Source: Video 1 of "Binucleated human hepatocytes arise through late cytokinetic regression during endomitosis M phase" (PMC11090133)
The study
The authors use organoids grown from human fetal liver hepatocytes (Hep-Orgs), cultured in 3D, to study how hepatocytes go through M phase and how cells with two nuclei arise. They film living organoids with fluorescently tagged proteins and compare different types of M phase.

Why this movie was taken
It is one of a pair of example movies, each following a cell through M phase. The line is Hep-Org 2, with no drug treatment mentioned. Endogenously tagged β-tubulin-mNeonGreen (green) shows microtubules, including the mitotic spindle; endogenously tagged E-cadherin-tdTomato (magenta) marks cell membranes. Left panel: colour overlay; middle: tubulin alone; right: E-cadherin alone, both in gray with dark meaning more signal. Spinning disk microscopy, one frame every 5 min. The printed clock is in minutes relative to nuclear envelope breakdown (0) and runs from -40 to 360 min. No scale bar is given; whether frames are single planes or projections is not stated.

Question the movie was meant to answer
How do the microtubules and the cell membrane change as this cell passes through M phase, when, and how does it end?

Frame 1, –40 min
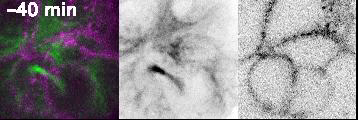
These are human fetal hepatocytes packed into a 3D organoid. E-cadherin-tdTomato marks the contacts where neighbours adhere, and β-tubulin-mNeonGreen reports both free tubulin and microtubules, shining most where filaments are bundled. In interphase, hepatocyte microtubules carry cargo and support polarity, often arranged around the apical, bile canaliculus-facing surface rather than one central point. At M phase entry that network is dismantled and centrosomes build a bipolar spindle. After chromosome separation, the central spindle helps position an actomyosin furrow, which must pull in a membrane still attached to its neighbours. If the furrow fails to form, or regresses, one cell keeps two nuclei, a common state in liver. The movie asks which route this cell takes.

At 40 minutes before nuclear envelope breakdown, no spindle is present. Microtubules form diffuse cytoplasmic arrays, a looser patch, and one dense, tapering bundle lying close to a cell border. That bundle could be a stable interphase array, or possibly a midbody remnant from an earlier division; one frame cannot tell. Tubulin-poor areas probably include nuclei that still exclude tubulin. E-cadherin outlines several closely fitted cells, so adhesion appears intact, but nothing yet identifies which cell will divide.

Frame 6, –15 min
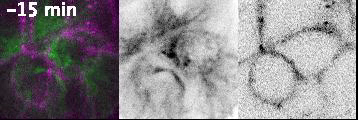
The cell bordered above by the arched E-cadherin contact is probably preparing to enter M phase, making it the best candidate for the one that will divide. Its tubulin patch lies beside a round, tubulin-poor area, most likely a still-intact nucleus. The patch looks denser in the tubulin view, but its signal in the overlay is unchanged since –40 min, so display scaling makes most of that difference and little real condensation has happened yet. By −15 min a small, weak focus lies apart from the main mass along the nuclear edge. A centrosome recruiting γ-tubulin and nucleating more microtubules in prophase would fit, but no centrosome marker confirms it, and the focus appears only in this frame.

In or along the rounded neighbour below, the thick bundle thins, bends into an arc and loses more than half its peak signal. Such a long, flexible form favours a stable interphase bundle over a midbody remnant; it may be disassembling or leaving the focal plane.

E-cadherin contacts stay continuous where they are clearly seen, while the candidate cell's profile grows by about a quarter and deepens between its neighbours, so it probably changes shape without losing adhesion.

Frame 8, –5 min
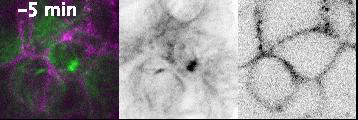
The candidate cell is shifting its microtubules from an interphase-like array to a single strong organising site, as expected in late prophase. The small focus on the nuclear edge persists and roughly doubles its signal over 10 minutes, becoming the densest tubulin structure in view. The clump beside the nucleus is only starting to weaken, by roughly a tenth in the overlay; it and the neighbouring arrays look much paler in the tubulin view mainly because that display is rescaled to the bright focus. In other cells, maturing centrosomes recruit γ-tubulin while mitotic kinases destabilise interphase microtubules; here the growth of the focus comes first.

The weakening clump now looks less like a second centrosome than like interphase array. The slightly elongated focus could hold two unresolved centrosomes, or the partner may lie out of plane. The nuclear region still looks tubulin-poor, consistent with an intact envelope, and no bipolar spindle is visible.

E-cadherin contacts remain in place and now nearly meet at the cell's lower corner, so adhesion persists. The neighbour keeps a short rod with a faint arc beyond it, so its bundle has not clearly disassembled.

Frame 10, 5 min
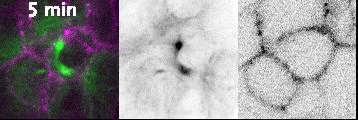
The cell enters prometaphase and builds a bipolar spindle, confirming it as the one to follow. At nuclear envelope breakdown the single dense focus resolves into two adjacent ones, and the old clump beside the nucleus drops sharply. Five minutes later the foci lie nearly three times farther apart, joined by a curved microtubule bundle. The earlier focus therefore probably held both centrosomes, and the fading clump was interphase array.

Most of the separation follows envelope breakdown. In other cells, kinesin-5 drives it by sliding antiparallel microtubules apart, probably here too. The bundle bows around a tubulin-poor region, presumably the chromosome mass, which microtubules have yet to penetrate. With no DNA marker, kinetochore capture and alignment cannot be judged.

Neighbouring arrays keep their brightness in the overlay, so their paling in the tubulin view is display scaling and not a change in those cells. E-cadherin still encloses the cell, whose side begins to bulge but whose overall elongation has hardly changed, so mitotic rounding is only starting, without visible loss of adhesion. The neighbour's short rod persists, so it is not simply disassembling.

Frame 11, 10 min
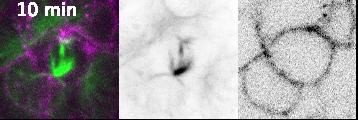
The cell's microtubules have begun invading the space the chromosomes probably occupy, so the prometaphase spindle is changing from one bowed bundle into several straight fibres. The lower pole sends up thick, finger-like bundles with tubulin-poor gaps between them, and the middle one runs toward the upper pole. Chromosomes, unlabelled here, may fill those gaps while their kinetochores capture and stabilise fibres.

The poles lie only slightly farther apart than at 5 min, so most of their separation is already done. Tubulin is now strongly unequal: dense below, faint above. A tilted spindle with its upper pole out of focus could explain this, as could truly uneven assembly. Fine microtubules splay from the upper pole beneath the E-cadherin contact, probably astral fibres reaching the cortex, where dynein pulls on them in other epithelia.

The cell rounds further within continuous E-cadherin contacts. The rod near the lower pole now looks like a longer filament lying mostly on the neighbour's side, so it may be the neighbour's bundle returning to focus.

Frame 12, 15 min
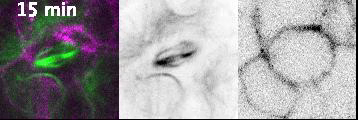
The spindle becomes a compact bipolar spindle and swings through roughly 65–70° within the cell, assuming each pole took the shorter path. The formerly lower pole now lies near the side junction, while the other faces the opposite side. Tubulin density is more even between the poles, supporting my tilt idea over truly uneven assembly, although continued growth could also balance them. In other epithelia, cortical dynein pulling on astral microtubules turns spindles, probably here too.

The fingers have become fibres converging at both ends around tubulin-poor gaps. The main bundle is weaker midway, where chromosomes may be gathering, but without a DNA marker this could be late prometaphase or metaphase.

The E-cadherin outline is smoother and fuller but still about 1.2 times longer than wide, so rounding continues within neighbour contacts, though the lower contact looks faint. The filament below stays behind as a long arc as the spindle turns away, strengthening the case that it belongs to the neighbour.

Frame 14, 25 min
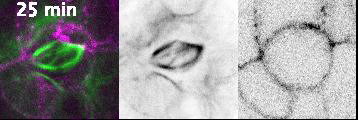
The cell consolidates its bipolar spindle and is probably in late prometaphase or metaphase, still with no sign of chromosome separation. The spindle grows about a quarter longer by 20 min, then holds that length while it keeps widening. Either added microtubules or a spindle lying flatter in the focal plane could explain the early lengthening. Thick bundles now bow along both flanks around a paler core crossed by thin oblique fibres. Chromosomes may fill that core, but without a DNA marker their alignment cannot be judged.

The large swing has ended; the spindle now only rocks by about 10–15°. Its poles lie just inside two E-cadherin junctions on opposite sides, where several cells meet. In hepatocytes, poles tend to point at cortex rich in LGN, which recruits force generators [PMC3866089]; a similar cue may anchor this axis, or the match may be chance.

The cell goes on rounding, its outline now only about a tenth longer than wide and its section larger. Its lower contact is traceable again, so the earlier faintness was not lasting loss of adhesion.

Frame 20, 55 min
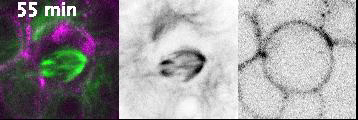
The cell remains in late prometaphase or metaphase, remodelling its spindle without clear anaphase: no two half-spindles move apart and no furrow forms. In many cultured human cells anaphase starts sooner, so the spindle checkpoint may still be waiting for chromosome attachment or alignment; unlabelled chromosomes leave this untested.

The two poles now behave differently. One stays dense and focused near its E-cadherin junction through 50 min, while fibres at the other become faint and poorly gathered from 35 min. By 55 min that weaker end shows two dense tufts. Tilt out of focus could explain the fading and slight apparent shortening; the tufts could be an optical section through a broad pole, or a pole losing focus or splitting. One frame cannot decide.

The whole spindle then sits deeper in the cell, both ends farther from their junctions, weakening my idea of stable anchoring there. E-cadherin still encloses an almost circular cell, so rounding and adhesion persist together.

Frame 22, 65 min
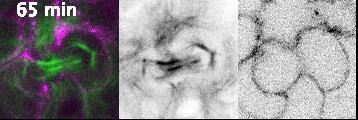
The cell exits the spindle-checkpoint wait and is now in late anaphase or telophase, with cytokinesis underway. By 60 min the spindle has lengthened and the cell is slightly stretched along its axis, so anaphase probably began around 55–60 min. By 65 min the poles lie about half again as far apart as at 55 min. Parallel microtubule bundles span the cell's middle as a central spindle, and tubulin-poor gaps separate them from the polar arrays, probably where the unlabelled chromosome sets lie. With just two polar arrays, the earlier tufts probably reflected optical sectioning rather than a splitting pole.

A furrow has cut in from both sides within five minutes, more than halving the waist. The central spindle crosses it, consistent with RhoA activation driving actomyosin contraction. E-cadherin lines the indentations, and the lower neighbour follows as a wedge, so adhesion persists. Furrow failure to form is now ruled out, but regression into one binucleated cell is not.

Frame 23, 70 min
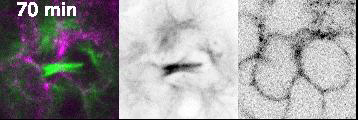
The dividing hepatocyte is now in telophase with its furrow almost fully ingressed, and it gathers its central spindle into one intercellular bundle. The parallel bundles seen at 65 min merge into a single dense wedge that crosses the E-cadherin boundary between the two forming daughters. The contracting ring probably squeezes them together while PRC1 and centralspindlin crosslink their antiparallel overlaps, as in other animal cells. The wedge is thicker on one daughter's side and tapers into the other, so compaction is uneven, or the bundle is tilted.

The polar arrays loosen unequally. In the overlay, the one in the tapering daughter stays about as dense as at 65 min, while the one on the thicker side weakens and loses its sharp form, through disassembly or defocus. The tubulin view makes both look faded because it is rescaled to the very dense bundle.

E-cadherin now makes a nearly continuous line between the daughters, as opposed membranes come together and probably begin a new contact. Each daughter keeps its outer contacts. The bundle still bridges them, so neither abscission nor protection from furrow regression is shown.

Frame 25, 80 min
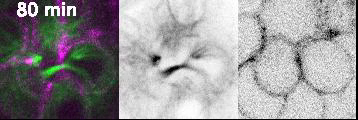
The daughters are reorganising their microtubules for interphase while the bridge between them keeps remodelling. The central bundle narrows and bows into an arc peaking at the new boundary. By 80 min it thins strongly on the daughter where it already tapered and stays dense on the other side. Continued compaction plus partial disassembly probably explains this, though tilt may hide one arm; abscission is not shown.

A compact tubulin focus appears near the denser-armed daughter's outer E-cadherin junction and enlarges, probably its centrosome. Its sudden appearance suggests that this pole had left the section at 70 min more than it had disassembled. In the other daughter, the polar array moves stepwise toward the new boundary and, by 80 min, fans microtubules around a tubulin-poor region, probably the re-forming nucleus. In hepatic cells, new apical surface can form at the site of cytokinesis [PMC3866089]; this array may be turning toward such a site, but no apical marker shows it.

E-cadherin persists along the shared boundary as both daughters keep their outer contacts, so no furrow regression is visible.

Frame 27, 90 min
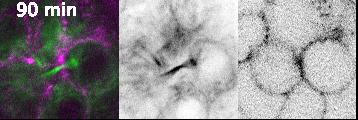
The daughters continue into interphase while the bridge matures towards a midbody-like bundle. By 85 min the bent arm in the tapering daughter is gone, and by 90 min the bundle is straighter and slimmer, densest near the new boundary and tapering into the other daughter. This fits loss of outer central-spindle microtubules while crosslinked overlaps persist, though no midbody marker confirms it.

The tapering daughter's fan condenses by 85 min into a compact focus beside the boundary, with fine fibres linking it to the bridge. This strengthens the idea of its centrosome approaching the bridge, where it may help set the future apical side. Next to it, a large, round tubulin-poor region now has a clear edge and holds less than half the tubulin signal of the surrounding cytoplasm, so it is probably the re-formed nucleus. The cytoplasm looks darker in the tubulin view only because the display is rescaled; its overlay signal has not risen. In the other daughter, the focus loosens and becomes a short rod, making my centrosome identification less secure.

E-cadherin stays concentrated along the new boundary near the bridge. The daughters remain separated by membrane, but abscission is not shown.

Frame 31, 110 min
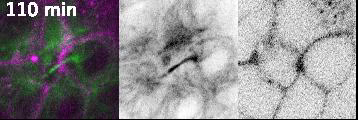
The daughters settle into interphase shape and adhesion while the microtubule bridge between them stays intact, about 45 min after furrowing was first visible. The bundle slims, and the organising focus beside one daughter's nucleus merges with its end into a hooked, continuous strand by 100–105 min. Either this focus feeds microtubules into the bridge, or the two simply overlap in this view. The strand is densest just inside the other daughter, where only a faint tail continues, but neither side shows a clear break, so abscission is not shown. In other human cells it often takes an hour or more.

In that other daughter, the short rod loosens into a diffuse patch and drifts modestly toward the new boundary. If it is the centrosome, both daughters may be orienting toward a shared apical site, but this remains a guess.

E-cadherin stays concentrated in a short, thick contact at the bridge. The rod-side daughter becomes angular, with straighter neighbour contacts, so mitotic rounding is relaxing and the furrow shows no regression.

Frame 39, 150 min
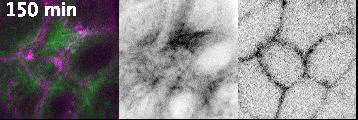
The daughters dismantle the microtubules of their bridge from one side, as expected around abscission. The strand's end beside the visible nucleus weakens first, between 115 and 130 min. A thin strand still reaches across the E-cadherin boundary until about 140 min; at 145 min only a short, dense remnant lies inside the rod-side daughter, and by 150 min it is lost. A neighbour's dense array stays strong, so general bleaching is unlikely. In HeLa cells, bridge microtubules are cut on one side about 90 min after the furrow has ingressed, and the membrane is cut only later [PMC10908825]. Loss here 70–80 min after ingression fits such a microtubule cut, but membrane scission is not seen and the final remnant may have left the focal plane.

The visible nucleus enlarges and becomes oval, consistent with nuclear import and expansion in G1, or a wider optical section. The other daughter's nucleus is not clearly resolved.

E-cadherin spreads from the thick spot into a longer, slimmer contact, and the smaller daughter gains a crisp, closed outline. Together with bridge loss this favours two separate cells, though a microtubule cut alone cannot exclude later regression of the furrow.

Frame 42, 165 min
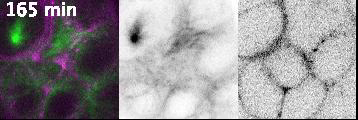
A neighbouring hepatocyte above the smaller daughter now appears to enter M phase, while the two daughters remain separate interphase cells. By 165 min this neighbour holds a compact, very dense tubulin focus with a short tapering tail, and between 160 and 165 min its angular E-cadherin border swells into a smooth arc. Rounding plus strong microtubule nucleation fits late prophase or early prometaphase. The focus appears within one 5-min step, so a pole or tilted early spindle may also have moved into view. A patch near its border fades by 160 min, possibly its interphase array being dismantled.

The seam between the rounding neighbour and the smaller daughter looks broader, perhaps because the contact now slopes through the section. The daughter herself keeps the same sectional size, so any push from the neighbour has not yet compressed her.

The daughters' shared E-cadherin boundary holds and no microtubule bridge returns, further supporting completed separation, though scission itself remains unseen. The dense array in the cell above the daughters keeps its signal in the overlay, so its paling in the tubulin view is scaling to the new focus.

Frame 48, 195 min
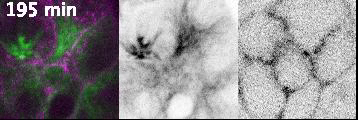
The neighbouring hepatocyte, not the followed daughters, now carries the mitotic activity, and it may be starting anaphase by 195 min. At 170-175 min its focus opens into thick bundles bowing around a tubulin-poor core, probably holding chromosomes. The earlier focus and tail were therefore more likely a tilted prometaphase spindle than prophase. The far pole is never clear.

Through 190 min the visible pole moves stepwise toward the smaller daughter, perhaps drawn by cortical dynein on astral microtubules. At 195 min the focused pole abruptly becomes separate clumps, with fine fibres splaying toward the cortex. Anaphase with enlarging asters would explain this, but a section through a broad or fragmenting pole could also explain the clumps. The neighbour's E-cadherin outline becomes angular on its far side, at the place where a contact with another cell, faintly visible since before this M phase, joins it. That corner is therefore more likely an old junction coming into view than a furrow.

The daughters keep their shared contact and interphase arrays, and no bridge returns, so their division remains stable beside a dividing cell. The array in the cell above looks darker as the spindle dims, but its overlay signal is steady, so this is display scaling.

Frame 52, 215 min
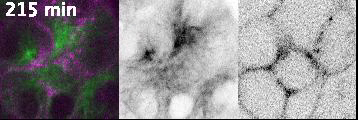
The neighbouring hepatocyte probably leaves M phase and starts rebuilding an interphase array, while the followed daughters stay divided. Its dense clumps vanish within five minutes, leaving scattered faint fibres at 200 min and a weak haze at 205 min. This speed fits spindle disassembly after anaphase, when falling Cdk1 activity changes microtubule dynamics, though movement out of focus could mimic it. By 210 min a compact focus with fine splaying fibres appears near the smaller daughter's contact; by 215 min it is smaller and weaker. It is probably a centrosome nucleating new microtubules, or a pole returning to view.

The neighbour's E-cadherin outline stays closed, with the corner on its far side persisting as a three-cell junction and no ingression deepening from it. Division across the imaging plane remains possible; this view cannot show whether that cell divides or becomes binucleate.

The cells rearrange as this neighbour exits M phase. The smaller daughter shrinks in section between 195 and 205 min, then partly recovers, and the larger daughter slides up alongside the cell above while its nucleus blurs. The two daughters keep a shared E-cadherin contact throughout, and no bridge returns. Completed separation therefore remains the best reading.

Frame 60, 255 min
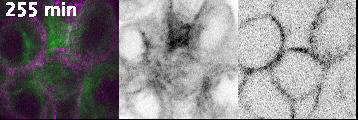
The mitotic neighbour has returned to interphase: a sharply edged, tubulin-poor region beside its microtubule focus grows into a large oval, most likely a re-formed nucleus importing protein. The focus is compact until 220 min, then loosens by 230 min into a crescent hugging that nucleus and thins to a rim by 255 min. This supports my reading of it as a centrosome rebuilding an interphase array. Only one nucleus is visible, so whether this cell divided or became binucleate remains open. Its E-cadherin outline becomes smoothly round even now, so roundness alone was weaker evidence for mitosis than I implied.

Both followed daughters are still in view as separate cells. The larger one now lies beside the cell above, and its single oval nucleus sharpens again from 225 min. The smaller one keeps a closed E-cadherin border, grows by more than a third in section and holds a diffuse microtubule mesh. They share a short contact, crossed by no bridge. Release from a rounding neighbour, growth or a wider section could explain the broadening. The small cell beneath narrows as its nucleus fades, probably moving out of plane. In the cell above, the dense array spreads from a wedge into a broad mesh, consistent with a persistent interphase network.

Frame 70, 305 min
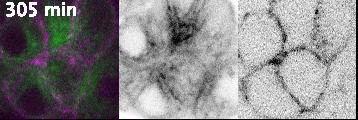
The smaller daughter stays a separate interphase cell and reshapes to fit its neighbours, changing from round to a downward-tapering teardrop mainly between 265 and 290 min. The small cell beneath it shrinks to a sliver and is lost from view by 290 min. The daughter may be spreading into that space, or the optical section may have shifted. The nucleus of her larger sister also fades, so some movement through the plane is likely.

Her microtubules form an arc beneath the lower cortex at 265 min, which breaks up within 15 min; later bundles run along her straightening sides. This suggests that the interphase array follows the new shape, with no spindle or bridge.

Between the two sisters, the sharp E-cadherin contact gives way from about 265 min to a hazy patch that later thins. It is probably their shared membrane cut obliquely as the larger sister tilts or leaves the plane; the two outlines stay distinct around it, so nothing suggests that they fuse. E-cadherin condenses by 295 min into a dense spot at the corner shared with the formerly mitotic neighbour, whose outline becomes more angular. Junctions may be strengthening there, or membranes may overlap in the section.

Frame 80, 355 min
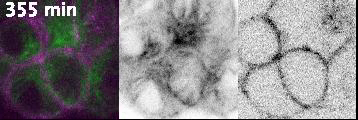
The smaller daughter remains a separate interphase cell, and a single, probable nucleus now becomes clear in it. A faint tubulin-poor area persists through 340 min, then deepens and gains a rounded edge at 345 min, filling much of the cell by 355 min with microtubules cupped around it beneath the lower cortex. Nuclear growth or a shift in optical section could reveal it. One visible nucleus, a closed E-cadherin border and no returning bridge fit completed cytokinesis rather than a binucleate outcome, although a single view could miss a second nucleus.

The daughter's teardrop broadens into an oval, mainly after 345 min, perhaps as neighbour tension eases. The dense E-cadherin corner spot weakens between 305 and 340 min and partly brightens again by 355 min, so lasting junction strengthening is not supported. The formerly mitotic neighbour gathers a tubulin patch beside its nucleus from about 330 min, probably an interphase organising site.

The larger sister leaves the section: her sharp contacts with the smaller daughter and with the cell above give way to a receding haze. This is probably obliquely cut membrane followed by loss from the plane, not lost adhesion, but it ends direct sight of her.

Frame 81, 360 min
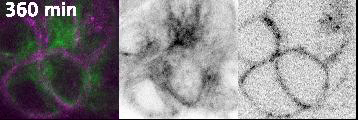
The smaller daughter ends the movie as a separate interphase cell, with little real change in this last step. Her probable nucleus keeps excluding tubulin and has a slightly clearer, rounder edge, while microtubules still cup it along the lower cortex. That the same single region persists in a second frame makes it less likely to be a chance gap in the array, though a second nucleus out of plane cannot be excluded. E-cadherin still encloses her; its small shifts and patchier signal are no more than frame-to-frame variation.

Taken together, the followed cell breaks down its envelope at 0 min, builds a spindle within about 15 min and probably starts anaphase at 55–60 min. It furrows by 65 min and loses its microtubule bridge by about 150 min. Both daughters stay in view with a sharp shared contact until about 270 min, each with one visible nucleus when it is in focus; after that the larger one drifts out of plane. Separation lasting more than three hours from furrowing to 270 min, with no returning bridge, best fits completed cytokinesis producing two cells, rather than one binucleated hepatocyte. Membrane scission itself was never seen.

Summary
This fetal hepatocyte stays attached to its neighbours while it replaces its interphase microtubules with a spindle, divides and rebuilds an interphase array. Before envelope breakdown (0 min), one tubulin focus grows on the nuclear edge while the older array weakens; it resolves at 0 min into two poles, probably the centrosomes. A bipolar spindle forms by about 15 min, swings by roughly 65–70°, then persists to about 55 min, while the cell rounds within E-cadherin contacts until it is nearly circular by 40–55 min. Chromosomes are unlabelled, so anaphase onset at 55–60 min is inferred from spindle elongation.

By 65 min a furrow pinches the membrane, probably through actomyosin contraction. The central spindle narrows into a bridge at 70–80 min as E-cadherin lines the boundary between daughters. The bridge weakens from one side from 115 min, still crosses the boundary at 140 min and is gone by 150 min. A neighbour, with a tilted spindle, passes through M phase at about 165–220 min; its outcome is unclear. Both daughters can be followed as separate cells sharing a sharp contact until about 270 min. The larger then leaves the plane, while the smaller remains enclosed through 360 min with one probable nucleus.

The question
The movie answers most of this clearly. Microtubules go from interphase array to single focus (–5 min), bipolar spindle (15–55 min), elongated spindle with central bundles (60–65 min), bridge (70–145 min) and interphase array. The membrane rounds mainly from 10 to 40 min, furrows at 65 min and forms an E-cadherin-lined boundary between two daughters by 70–80 min. Bridge loss by 150 min and continued separation best fit completed cytokinesis, giving two cells rather than one binucleated cell.

The companion movie shows why duration matters: in that endomitotic cell an E-cadherin partition also forms, by about 30 min, but dissolves by about 110 min. Here the boundary lasts about 200 min from furrowing to 270 min. The ending is still only partly proven. Membrane scission is unseen, DNA is unlabelled, a second nucleus could lie out of plane, and the last frames show only one daughter clearly.

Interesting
1. The spindle swings at 10–15 min, then its poles lie near opposite multicellular junctions until about 50 min. In hepatocytes, poles tend to point at LGN-rich cortex [PMC3866089], so junctional cues may orient division, but the poles later move away and tilt could contribute. Confidence: moderate for rotation, low for cause. Test: 3D imaging with NuMA or LGN labelling and dynein or E-cadherin perturbation.

2. One daughter's polar array moves to the new boundary at 75–85 min, beside the bridge. This could mark a future bile canaliculus, since hepatic cells can make new apical surface at the cytokinesis site [PMC3866089], but no lumen is identified. Confidence: moderate for movement, low for purpose. Test: co-image centrin, an apical marker such as MRP2 and a midbody marker, then ablate the centrosome or bridge.

3. The bridge is lost asymmetrically, with a remnant in one daughter until 145 min. In HeLa cells bridge microtubules are cut about 90 min after ingression and the membrane later [PMC10908825], so this may be a one-sided microtubule cut before scission; defocus could mimic it. Confidence: moderate for asymmetry, low for inheritance of the remnant. Test: volumetric imaging of CEP55 and CHMP4B with a membrane marker, comparing many divisions, including those producing binucleated cells.

